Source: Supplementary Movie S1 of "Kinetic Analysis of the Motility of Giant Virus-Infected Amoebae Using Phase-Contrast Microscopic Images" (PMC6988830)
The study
The authors wrote a program, PKA3, that detects and tracks cells in time-lapse phase-contrast images, and used it to compare Acanthamoeba castellanii left uninfected or infected with one of two giant viruses of the family Marseilleviridae, kyotovirus or hokutovirus.

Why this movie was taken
It is the original, unprocessed recording of the hokutovirus-infected amoebae (M.O.I. = 1), grown in 100 µL PYG medium in one well of a 96-well plate. Single greyscale phase-contrast panel, 4x objective, no fluorescent marker. Phase contrast gives bright halos, and the inside of a cell can look similar to the background. Images were taken every 45 s for 36 h after infection; the file has many repeated frames, so the picture effectively changes about every 4.5 min (inferred). No clock or scale bar is seen in the first and last frames.

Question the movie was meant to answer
How do the number, shape, size, movement and arrangement of the amoebae change, if at all, over 36 h after infection?

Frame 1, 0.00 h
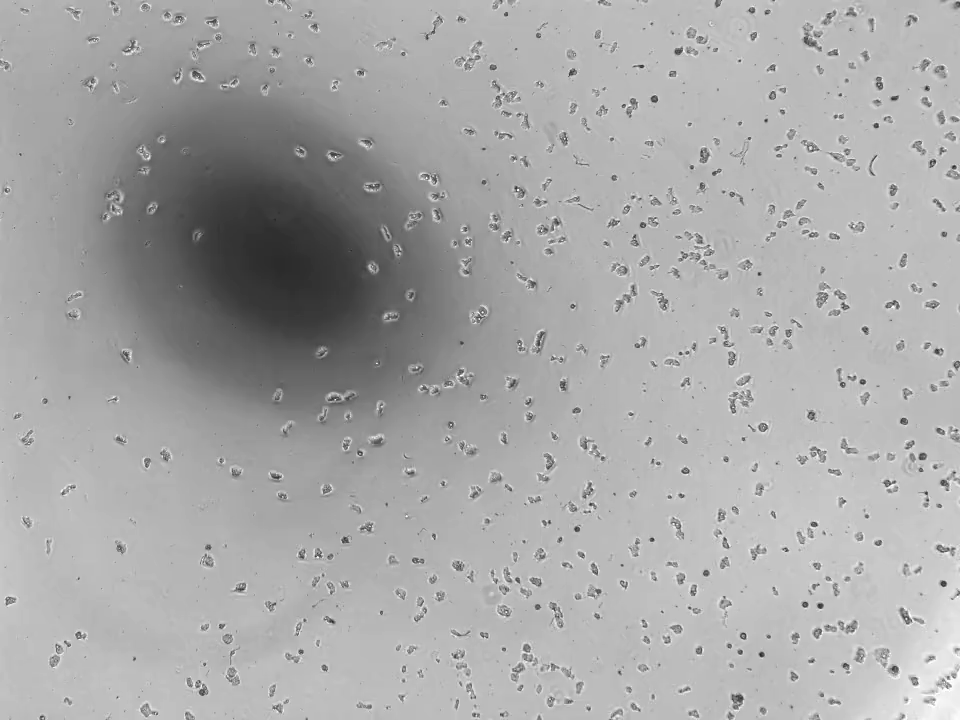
The well holds *Acanthamoeba castellanii* trophozoites, amoebae that normally adhere to the plastic and crawl by pushing out actin-driven pseudopods. In PYG they grow on dissolved nutrients, taken up largely by macropinocytosis, and divide by fission. Hokutovirus has been added; particles of its family are roughly 200 nm across, far too small to see here. Marseilleviruses are known from other work to enter by endocytic or phagocytic uptake, build a factory in the cytoplasm and eventually lyse the host. At an M.O.I. of 1, random uptake would infect about 63% of cells in the first round, leaving others to meet progeny virus later. The experiment asks how infection alters amoeba number, shape, movement and arrangement.

At the start, the population still looks largely like attached trophozoites: most cells are irregular, elongated or lobed, with granular interiors, lying singly or in small groups. A minority are compact, round and dark, possibly unattached, dying or encysted cells. The amoebae are denser on one side of the well, probably from uneven settling; the broad dark oval is shading, not a lesion in the population, since cells lie within it. Nothing yet distinguishes infected from uninfected cells, and motility cannot be judged from one frame.

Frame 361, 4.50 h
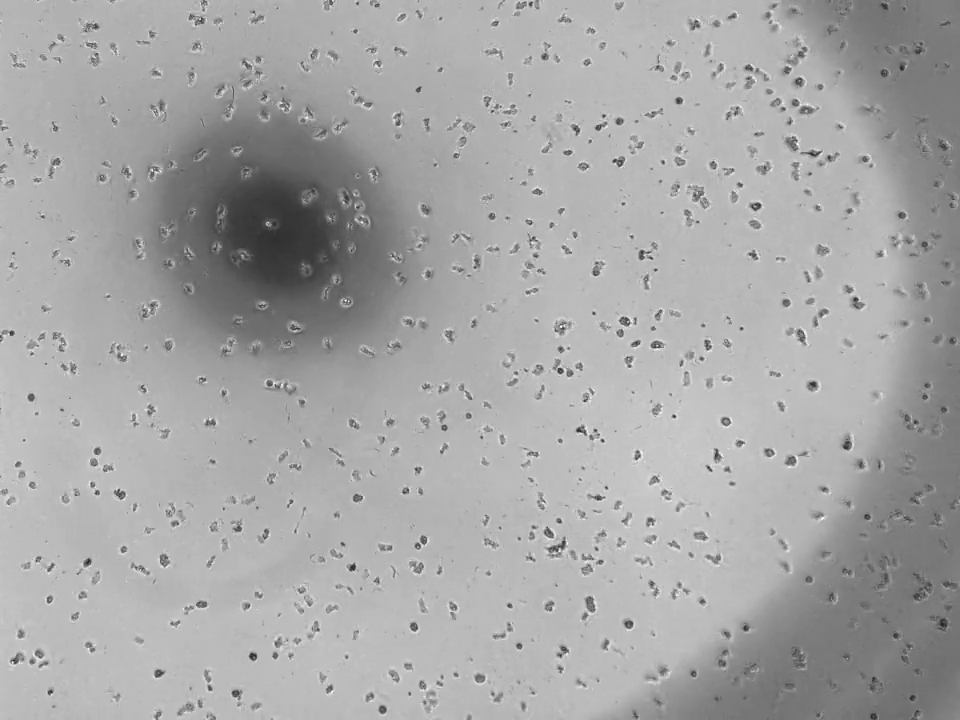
The amoebae are still crawling, and their wandering is spreading them through the well. Matched between pictures about 4 min apart, most follow short, turning paths with no shared direction, and only about one object in ten stays put. That is what pseudopod-driven trophozoites do, and it argues against drift as the main cause. The sparse third of the field goes from about 80 to 140 objects while the dense third falls slightly (about 190 to 175), so random crawling has largely relaxed the starting gradient, supporting uneven settling as its origin.

Most cells remain irregular or elongated. The proportion with near-circular outlines has not changed (about a quarter), although individual outlines are slightly smaller, so there is little visible sign of infection yet. In other work, marseillevirus factories form at 2 to 4 h and surface spikes (acanthopodia) are partly retracted by 4 h (PMC9769910); neither can be resolved here. Separate objects rise by about 15%, from division, cells entering the field, groups separating or shading that hid some at the start. Nothing suggests lysis.

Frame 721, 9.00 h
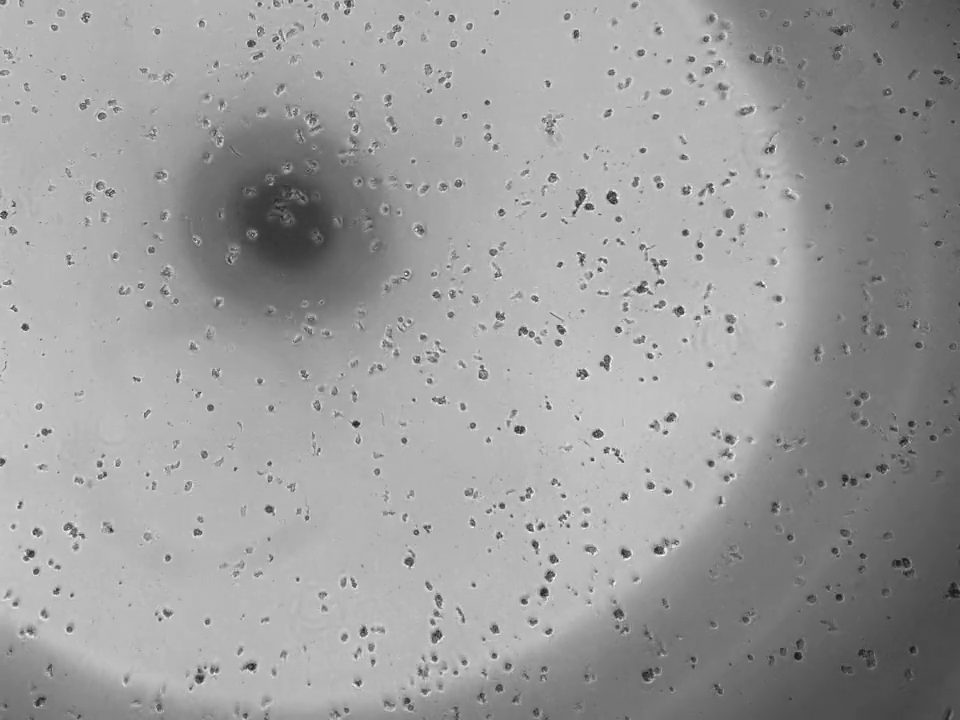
The amoebae are losing their crawling form: fewer of them move, and more are compact and round. The share of objects that stay put between pictures about 4 min apart doubles, from about 9% near 5 h to about 20% just before 9 h. Outlines shrink a little further, and by 9 h round cells stand among irregular ones in roughly comparable numbers. Because the trend lasts hours, brief handling stress or division alone is a poor explanation. Rounding probably reflects loss of adhesion and of actin-driven protrusion: in other work marseillevirus makes *Acanthamoeba* retract its acanthopodia as the actin network depolymerises, with progeny appearing at 6 to 8 h (PMC9769910). The study's companion recording of uninfected amoebae still shows irregular, wandering cells at 9 h. Encystment remains possible, as cyst walls cannot be resolved at 4x.

The cells that still move mostly take separate, turning paths, so crawling continues. Separate objects peak slightly around 6 to 7.5 h and return at 9 h to the 4.5 h level, so there is no sign of net loss. A few tight, grape-like knots of round cells have appeared, the first hint of cell-to-cell adhesion.

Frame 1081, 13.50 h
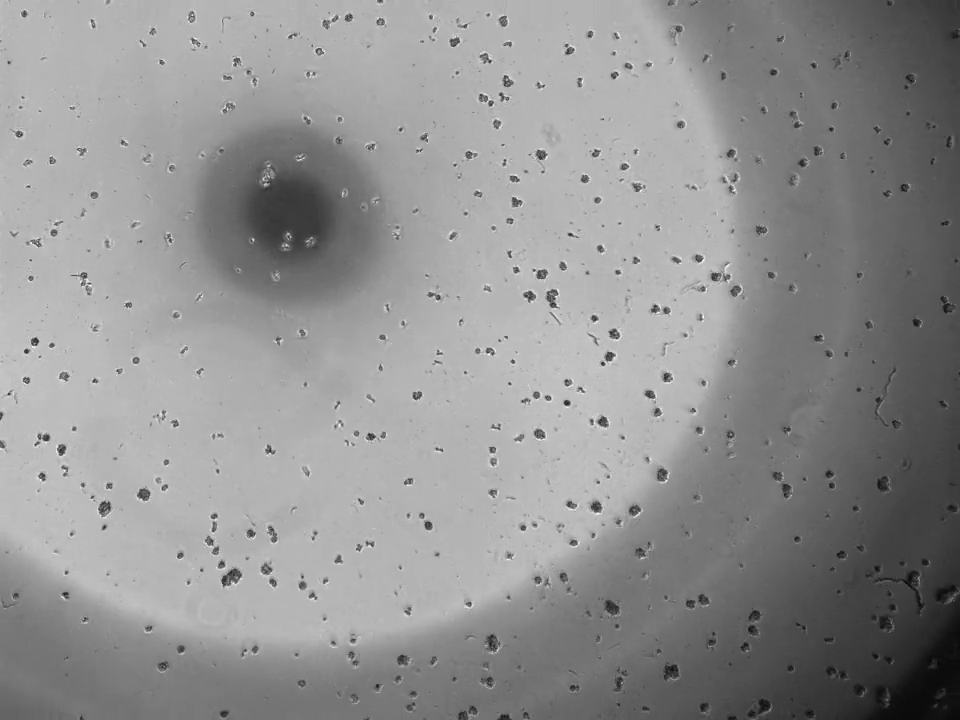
The infected amoebae are sticking together and losing their grip on the plastic, so the population starts to drift as one. Around 9 h the moving cells still go mostly their own way; from about 10 h they share a direction, and by 12 to 13 h single round cells and clumps alike travel along straight, parallel paths toward one edge of the well, about 4 cell diameters per half hour. Debris stays fixed and about a fifth of objects stay put, so a slow flow in the medium is probably carrying the loosened cells. Uninfected and kyotovirus-infected cells in the companion recordings still take separate, turning paths at this age, though flow may differ between wells.

Grape-like clumps become larger and commoner from about 9 to 10.5 h and travel and turn as units, so they cohere. In other work, such bunches are a trait of hokutovirus and its lineage B relatives, contain infected and uninfected cells, and are delayed by galactose, suggesting lectin-like binding (PMC6543897, PMC7966940). Shared drift probably helps cells meet.

Separate objects fall by about a quarter. Merging explains part; lysis may contribute, but no bursting is resolved.

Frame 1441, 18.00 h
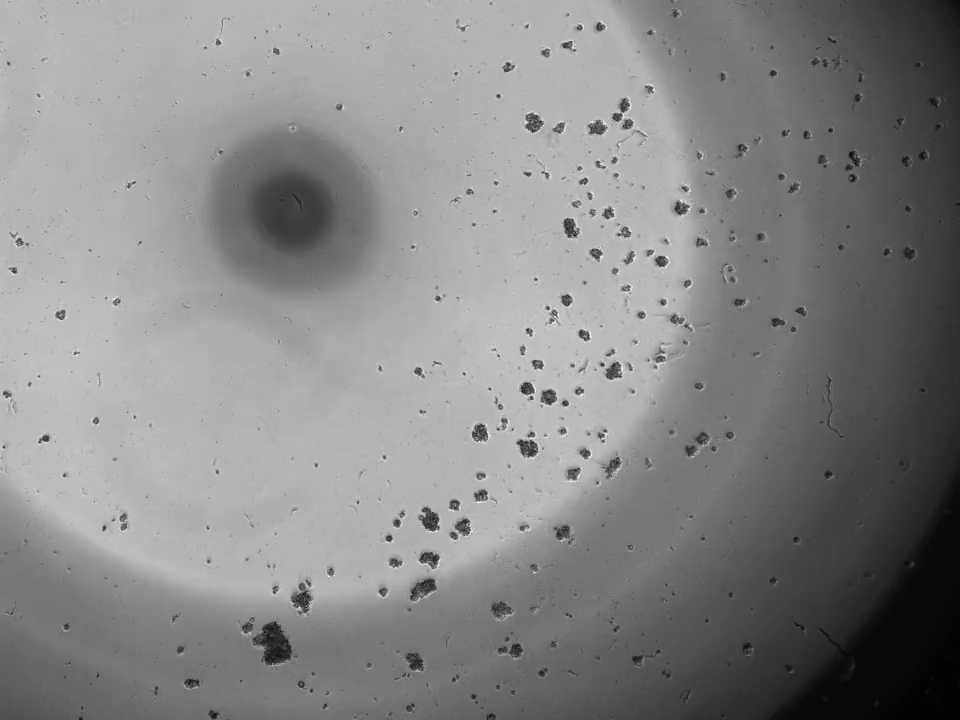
The infected amoebae are swept into a curved band and pile up there as bigger aggregates. Until about 16.5 h, cells and clumps from the middle of the well stream outward on parallel paths, about 4 cell diameters per half hour at the peak near 14 h, and clear the area round the dark oval. At the same time three quarters of those nearer the rim move inward, at roughly 3 diameters per half hour. The two streams converge on the band. Opposite, converging movements shared by round singles and clumps, over fixed debris, fit a circulating flow in the medium far better than crawling; what drives it is not shown.

Convergence brings sticky cells into contact. Clumps coarsen, a very large one is visible by 17.25 h, and separate objects fall from about 370 to 220. After 16.5 h the shared streaming weakens, more single cells stay put, and almost all clumps keep moving, so some clumps may also pull themselves. In other work, hokutovirus bunches move conspicuously and were thought to use their non-rounded members (PMC7966940).

Merging and transport out of view explain much of the fall in number. Lysis is plausible at this stage, since marseillevirus can lyse its host by 12 h in other work (PMC8208085), but no bursting is resolved.

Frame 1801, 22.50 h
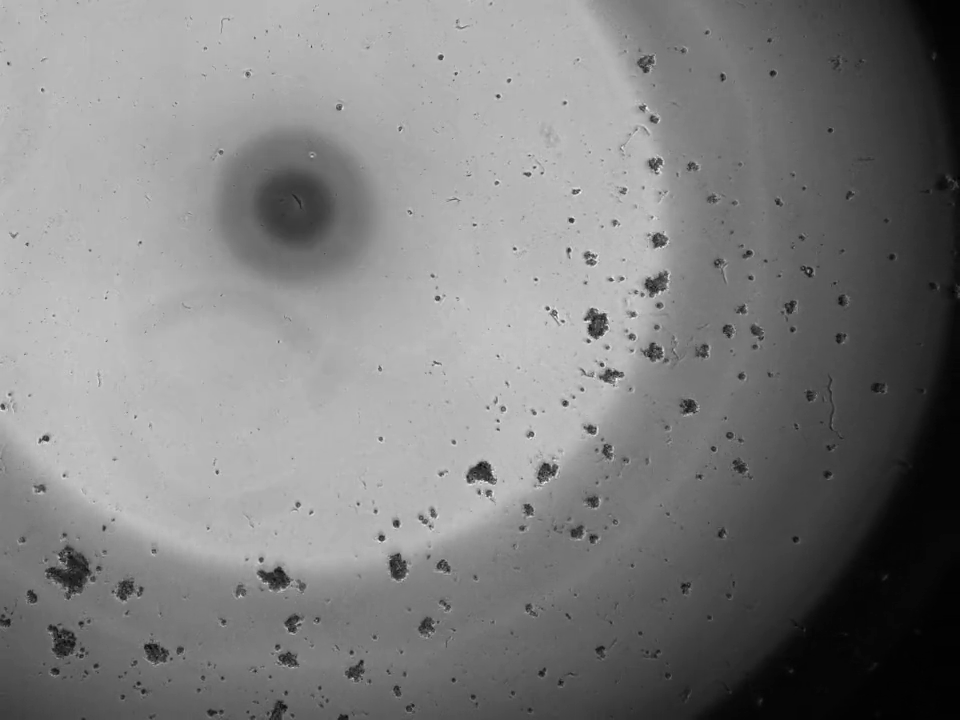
The infected amoebae keep consolidating into fewer, larger aggregates by fusion, while the shared flow that gathered them fades. Until about 19.5 h neighbouring clumps still tend to move the same way along the band, and the largest aggregate travels far until about 20 h, then almost stalls by 21 h. After that, neighbours agree less in direction. From 20 h more than half of the single round cells stay exactly where they are, whereas about nine in ten clumps still move, about 1.5 cell diameters per half hour. Weak flow acting on everything would not easily give that difference, so clumps probably begin to pull themselves along using members that can still grip and crawl, although clumps held loosely enough to drift remain possible.

Fusion is clear in the band: two touching clumps at 20.25 h form one lobed mass by 21 h, which becomes more compact by 21.75 h. Other groups join similarly. Sticky membranes would maximise contact, and crawling members could help draw the masses together.

Small objects and ragged edges remain around some aggregates, possibly loose cells or lysis remnants. The object count changes little (about 220 to 200), so most merging had already happened. No bursting is resolved and no spread, single trophozoites reappear.

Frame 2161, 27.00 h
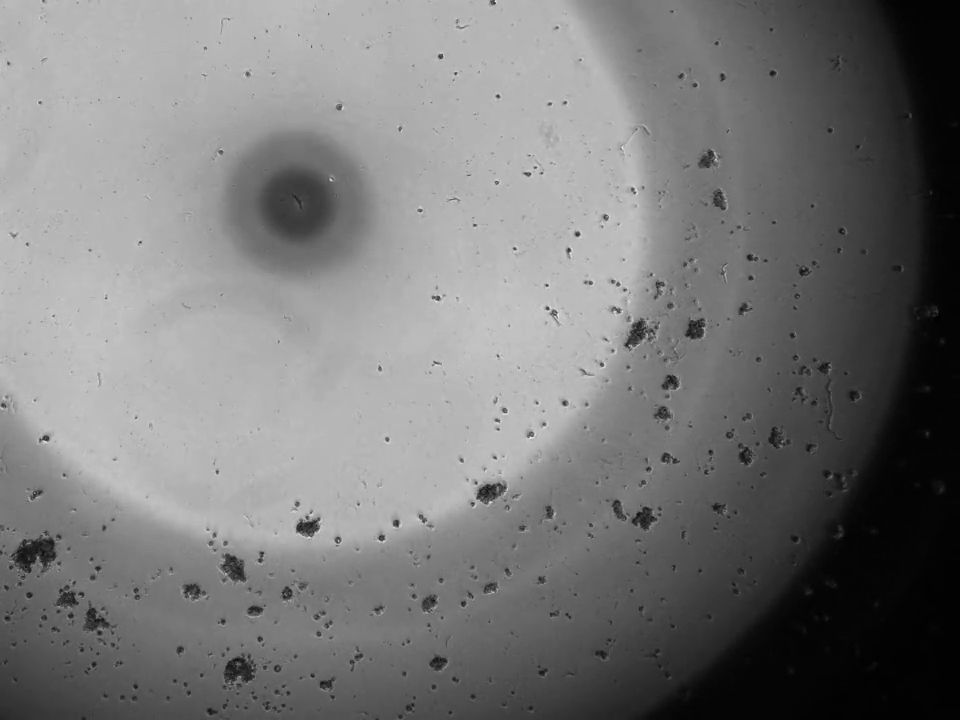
The aggregates are now moving and reshaping on their own while the single cells around them stay put, so at least some amoebae inside them are probably still active. Over half an hour about two thirds of single round cells do not shift at all, yet more than four in five clumps do, and by 26 h neighbouring clumps move in unrelated directions. Within minutes clumps change from compact to lobed, triangular or spiky and send out short projections, while single cells alongside keep their shape and place. This is hard to explain by flow. In other work, hokutovirus bunches include healthy cells and appear to move by their non-rounded members (PMC6543897, PMC7966940); those members cannot be picked out here.

Few new large masses form. Contact does not guarantee fusion: two large clumps nearly meet at 24 to 24.75 h, are briefly linked by a thin strand of cells at about 25 h, then part and are clearly separate by 27 h. Adhesion is strong enough to stretch a bridge, not to hold it.

Small round cells around the lower aggregates increase from about 30 at 24 h to about 55 at 27 h. Shedding from the clumps is likely, since few neighbouring singles are moving in. Isolated round cells in the cleared centre hold position, probably dead, encysted or attached. Mass lysis is not evident.

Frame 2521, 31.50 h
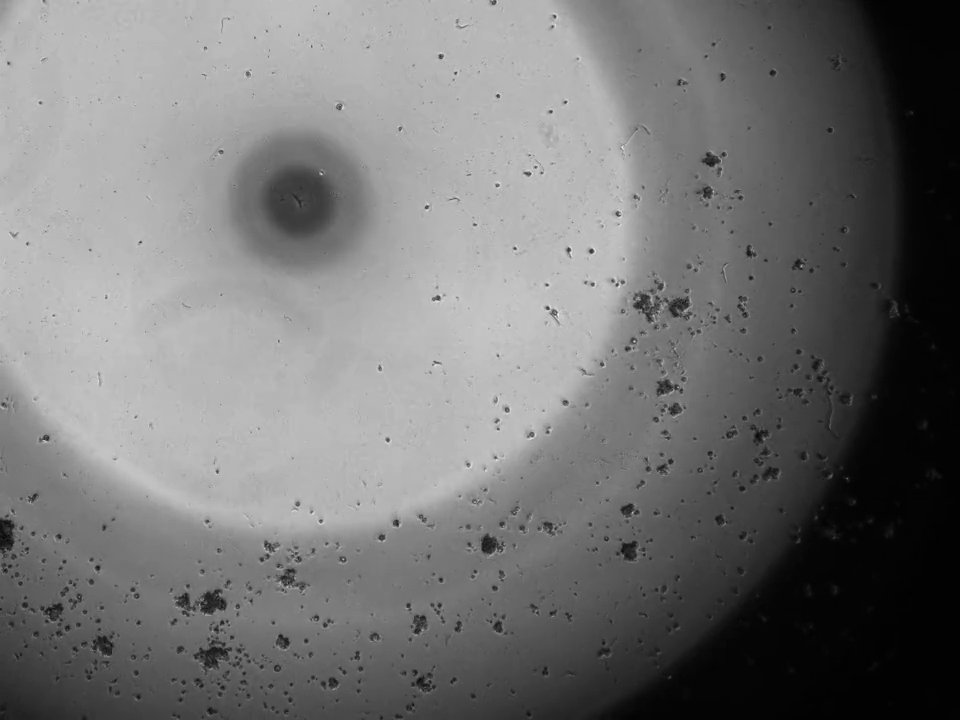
The infected amoebae's clumps crawl slowly and leave cells behind, so aggregation is partly reversing. A compact clump in the lower, inner part of the band shows this best: it moves outward and leaves single round cells along its path by 27.75 to 28.5 h, then opens into loose small groups by 30 to 31.5 h. The cells it drops stay where they were left while the clump moves on. Flow strong enough to carry a clump should disturb them too, so the clump is more likely pulled by its own still-motile members, leaving behind those that no longer hold on. A large clump farther along the band also becomes patchier, with more single cells around it. Shedding therefore explains at least some of the small cells whose origin was uncertain at 27 h. Their number around the aggregates rises until about 28 h and then holds roughly steady.

Adhesion between cells is probably weakening as hosts die or lyse, or as the surface molecules that made them sticky change; encystment is also possible. The released cells stay round and immobile, with no clear return of single crawling forms, and no bursting is resolved.

Cohesion is not lost everywhere: other clumps stay compact, and a small lower clump comes almost into contact with a larger one. The biggest aggregate is partly leaving view, so its loss from the field is not dispersal.

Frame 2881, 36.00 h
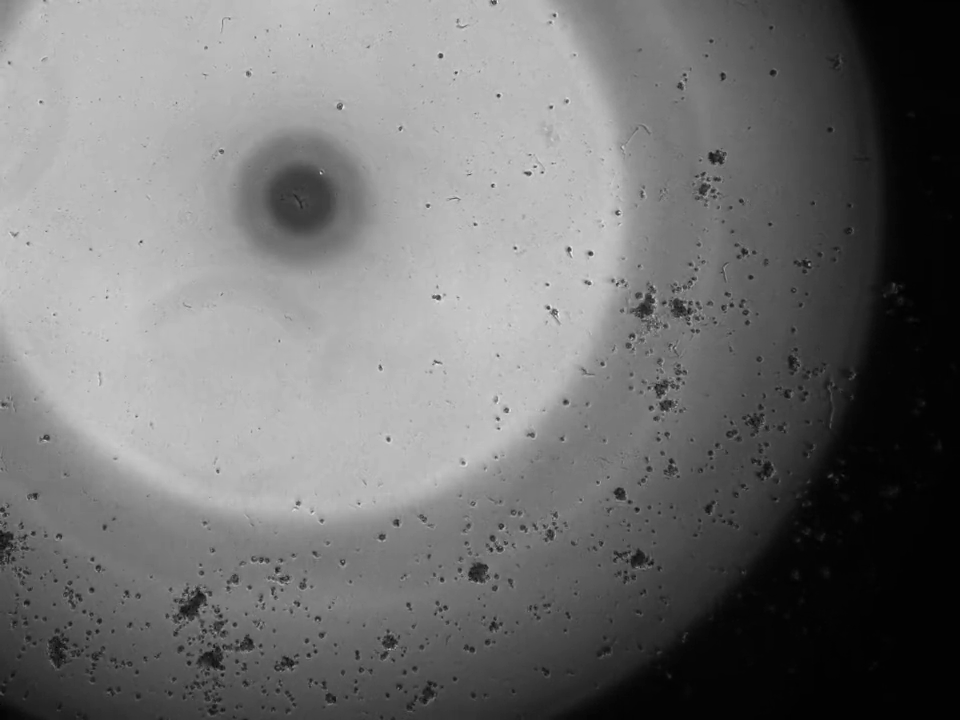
At 36 h the infected amoebae are still both joining and shedding, and the clumps remain the only clearly moving bodies. A large lower clump absorbs its small neighbour by 32.25 to 33 h. Two clumps farther along the band touch by about 33.75 h and form one elongated mass by 35.25 h. So adhesion has not been lost generally. The clump that was breaking up at 31.5 h creeps on outward, about 5 cell diameters by 36 h, changing outline and leaving a trail of small round cells that do not move. Several clumps on the far side of the band are ringed by such cells. Movement of clumps past motionless cells points to traction by surviving members rather than flow, though these members are not resolved. Clumps are slowing, which may mean fewer remain active.

Scattered single cells in the cleared centre stay put, suggesting dead, encysted or firmly attached cells. No spread, crawling population has returned. Over 36 h the amoebae went from dispersed crawlers to rounded cells swept together by flow, then to slowly crawling, shedding clumps. How many lysed cannot be counted. In the companion recordings uninfected amoebae are still irregular, crawling and more numerous at 36 h, and kyotovirus-infected ones are round and immobile without large clumps. Virus infection is therefore the likely cause of the rounding, and hokutovirus of the clumping, from one crop of each condition.

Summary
*Acanthamoeba* trophozoites normally crawl with actin-driven pseudopods that grip the plastic. In this hokutovirus-inoculated well they stopped crawling as individuals, rounded up, stuck together, were swept into a band and ended as slowly moving clumps that shed cells. Until about 5 h nearly all wandered in unrelated directions and evened out their uneven settling. Crawling waned and rounding grew from about 6 h. Clumps appeared at about 9 to 10.5 h. From about 10 to 16.5 h loosened cells and clumps drifted together, up to about 4 cell diameters per half hour, outward from the centre and inward from the rim, converging on a curved band over fixed debris; slow flow is the likely carrier. Clumps fused there to about 22.5 h as the shared drift faded. Later, clumps kept creeping in unrelated directions and changing outline within minutes while most single cells beside them stayed put, so some members were probably still motile. Shedding raised the number of single round cells between about 24 and 28 h. Some clumps still fused up to 36 h. No spread single cells returned, and no lysis was resolved.

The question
Shape and arrangement are clear: irregular, dispersed cells (0 h) become mixed round and irregular (9 h), then clumped (18 h), then clumps ringed by single cells (36 h). Individual outlines shrink by about 15% by 9 h, and clump size increases strongly by 18 h. Movement passes through three phases: individual crawling, shared drift, then slow independent movement of clumps among still cells. Separate objects rise from about 430 to 525 by 7.5 h, fall to about 220 at 18 h and recover slightly to about 240 at 27 h; merging, transport out of view and shading prevent a reading of cell number or death. The companion recordings help with cause: uninfected amoebae stay irregular, keep crawling and become more numerous, while kyotovirus-infected ones round up and stop without large clumps. Rounding thus goes with infection and clumping with hokutovirus, as in other work (PMC6543897, PMC7966940), though each condition is one cropped well.

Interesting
Clumps creep and throw out projections late in infection, when single round cells beside them are still. Other work finds uninfected cells in these bunches and suggests non-rounded members move them (PMC7966940). I am confident of the difference in movement, less sure who pulls. Higher magnification with an infection reporter and an actin label would show this.

Clumping partly reverses: cells are shed from about 24 h and stay where they are dropped, while other clumps still fuse. Stickiness may fade as hosts die, or shed cells may be cysts. I am fairly sure of shedding, unsure of cause. Viability and cyst-wall (calcofluor) staining would separate these; adding galactose, which delays bunching in other work, late would test whether the same binding still holds clumps together.

A few isolated round cells, such as one beside the dark oval, do not move between 18 and 36 h. They could be cysts, attached dead cells or uninfected survivors. Staining for viral capsid and cyst wall, then regrowth in fresh medium, would tell.

The shading contracts steadily, possibly because evaporation deepens the meniscus. Evaporation could drive the flow and raise osmolarity, which promotes *Acanthamoeba* rounding and encystment in other work. This is speculative; sealed, humidified wells with mock-infected controls and tracer beads would test it.

